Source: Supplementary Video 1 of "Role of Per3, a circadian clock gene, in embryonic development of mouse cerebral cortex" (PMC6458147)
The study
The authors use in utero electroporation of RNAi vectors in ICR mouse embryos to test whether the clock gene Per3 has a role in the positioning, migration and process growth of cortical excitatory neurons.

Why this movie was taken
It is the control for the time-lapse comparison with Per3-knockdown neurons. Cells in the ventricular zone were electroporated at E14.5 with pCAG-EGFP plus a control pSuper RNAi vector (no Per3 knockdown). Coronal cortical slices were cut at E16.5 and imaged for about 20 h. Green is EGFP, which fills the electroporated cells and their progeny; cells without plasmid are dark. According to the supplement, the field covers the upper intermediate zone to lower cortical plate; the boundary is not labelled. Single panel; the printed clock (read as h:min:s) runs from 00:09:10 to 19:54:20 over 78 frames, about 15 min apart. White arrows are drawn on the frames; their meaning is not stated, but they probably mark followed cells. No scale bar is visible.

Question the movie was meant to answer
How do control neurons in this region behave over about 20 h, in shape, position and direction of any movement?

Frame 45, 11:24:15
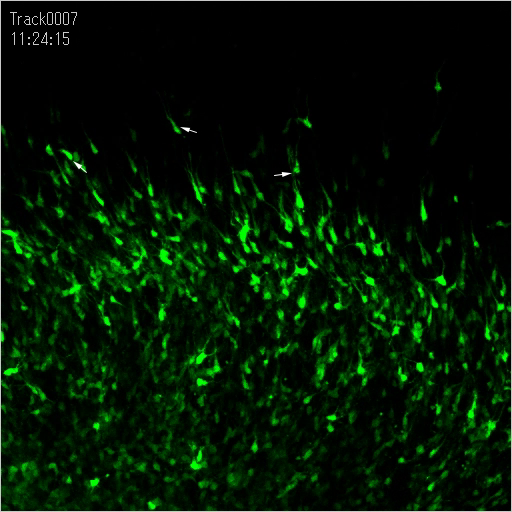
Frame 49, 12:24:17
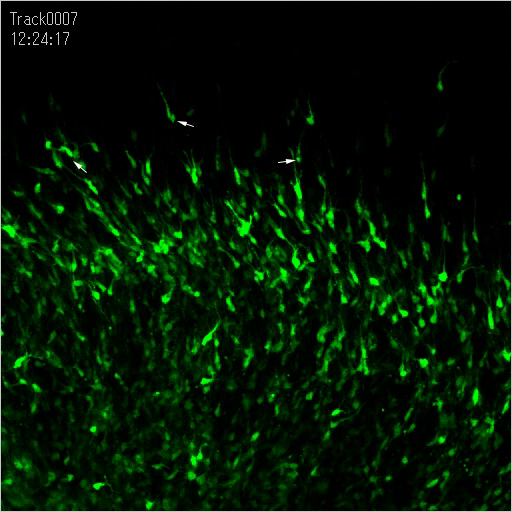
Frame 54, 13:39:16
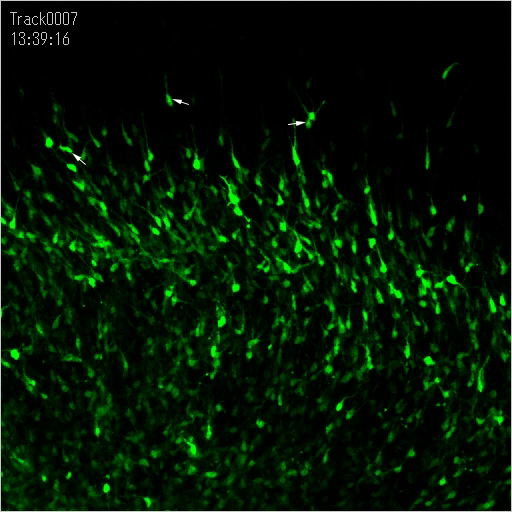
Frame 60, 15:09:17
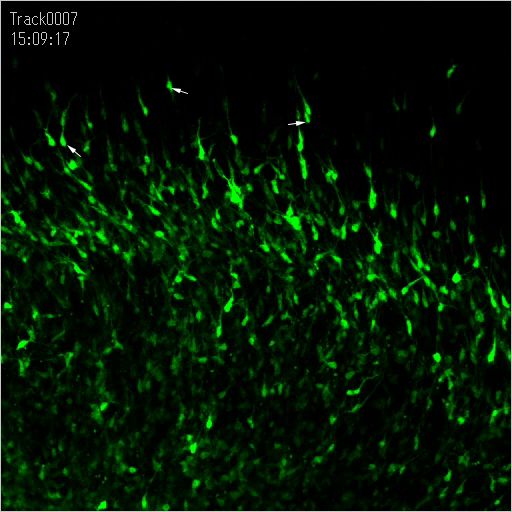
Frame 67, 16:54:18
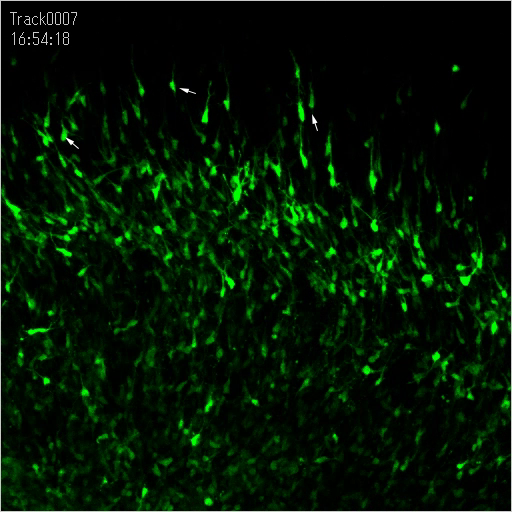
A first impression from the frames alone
A migrating neuron swings its leading process to the opposite tilt as it reaches the superficial band. Seen: at 11:54 to 12:24 its dominant process leans to one side of the radial direction, like many elongated deep cells. It is short, branched or upright around 13:24 to 15:39. By 16:54 to 17:54 the process leans to the other side, like most spindles in the band. Preferred axes therefore seem to differ between deep and superficial tissue, and this cell changes axis with position. The notes describe shared tilt only near the front. Inference: the cell may switch guide, follow a bent radial fibre, or turn where axon-rich intermediate zone meets plate. Its branching phase may be when the new direction is chosen.

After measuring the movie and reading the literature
One migrating neuron bends at a tilted strip
In a slice of embryonic mouse cortex, cell shapes lean one way in deep tissue and the other way in a strip that stays nearly in place while neurons climb past it, and one neuron followed by hand briefly swung its leading process over as it reached that strip, though few of the cells that could be tracked automatically did the same.

A young cortical neuron must stop searching, choose one leading process and climb into the cortical plate. The first reader thought one such neuron reversed its lean on entering the superficial band, and that deep and superficial tissue prefer different axes.

The test that speaks against a general rule comes first. Of 8 automatic tracks crossing the turn level, 1 flips its axis from right to left and 2 turn left at all; lines drawn 70 px away look much the same. The turn is therefore established in 1 hand-followed cell, with a neighbour agreeing by eye.

In that cell the process leans right (+14 to +40 degrees) until about frame 50, branches to both sides at frames 53-58, and leans left (-29 to -45) at frames 66-69; the soma path bends from about +30 to about -10. The left phase lasts about an hour. By frames 76-78 the process is nearly vertical, and much of the strong left lean at frames 70-75 belongs to an overtaking neighbour. A swap at frames 68-69 cannot be excluded.

The tissue pattern is firmer. The axis measure, checked on a synthetic line, a flip and clipped images, gives a mild right lean in deep tissue and about -26 in the band. This opposition holds in 6 of 8 columns. In the central field the strongest tilt stays at y 253-266 in 5 of 6 windows while the front climbs from 259 to 147. The other three movies also show a left-tilted strip, but Video 4 begins as a crop of Video 2, leaving at most three separate recordings; in Video 4 the strip shifts and fades, and opposite deep tilt is consistent only here.

The leading account, at about even odds, is a kinked guide path near the intermediate zone/plate border. Cells moving along radial fibres is established; a kink in them here is inference, since nothing but the neurons is labelled. Strip cells lean left yet move nearly straight up, and the zero crossing climbs with time, so a fixed track is not the whole story. Ordinary process search and slice shear remain real rivals.

The paper does not discuss tilt, but Fig. 3a plots control tracks that hook near the border and then run up and left. The nearest opened review describes search followed by commitment to one process. What is left as new is the tilted strip: modest, and needing labelled fibres, uncultured sections and 3D tracks.

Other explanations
1. Ordinary process search during the multipolar-to-bipolar transition, the brief left process being chance: 30%. For: processes on both sides at f41 and f53-58; only 1 of 8 automatic tracks flips right to left; known behaviour (PMC4231986). Against: sign and place match the local axis; the soma path turns too.

2. Slice warping or shear in culture: 15%. For: early drift; shape and motion disagree; deep tilt grows; the strip fades in Videos 2 and 4. Against: tilt is already -24 to -26 in the first 12 frames; a single rigid rotation cannot produce opposite leans at two depths. Only uncultured sections could settle it.

3. Wrong cell after f67, or the neighbour's shape read as a process: 5% as the full account. For: overlap at f68-75. Against: the left peak starts at f66 before the overlap.

Axons versus fibres as the guide cannot be separated here and are both inside the leading account.

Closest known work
Nearest: PMC4231986 (opened in passages), review; multipolar cells change direction often, then fix one pia-directed process and move along radial glia. Same: two-sided search, then commitment. Left as new: a tilted strip and opposite leans by depth.
PMC7527468 (opened in passages): review; fibre guides, and branched, less-parallel leading processes linked to lateral dispersion, strongly in ferret, less in mouse. Differs: no standing strip.
PMC5723317 (opened in passages): human insula; principal neurons inferred to follow a curved radial-glia fascicle. Differs: fixed human tissue, another region.
PMC10957175 (opened in passages): mouse SP/IZ neurite angles used as a polarity score, bipolar neurons on fibres. Differs: no signed tilt by depth.
PMC7596244 (opened in passages): primate slices, process orientation relative to radial. Differs: no sign reversal.
PMC6458147 (source, opened in passages): hooked tracks in Fig. 3a, not discussed.

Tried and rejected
General single-cell turning: tested on 8 automatic crossing tracks with two off-level controls, not supported. The track set is small and the linker was not validated on known tracks, so this is weak evidence either way. Reversal of movement: not supported, about +18 falls to about 0. A strip that stands still in every movie: not supported (Video 4 shifts and fades; Video 2 weak test). Four separate movies: rejected, Video 4 begins as a crop of Video 2. Display, saturation and flip effects: rejected. Rigid slice rotation: rejected as the sole cause. Ten searches found no report of this strip; only openly licensed papers were searchable.

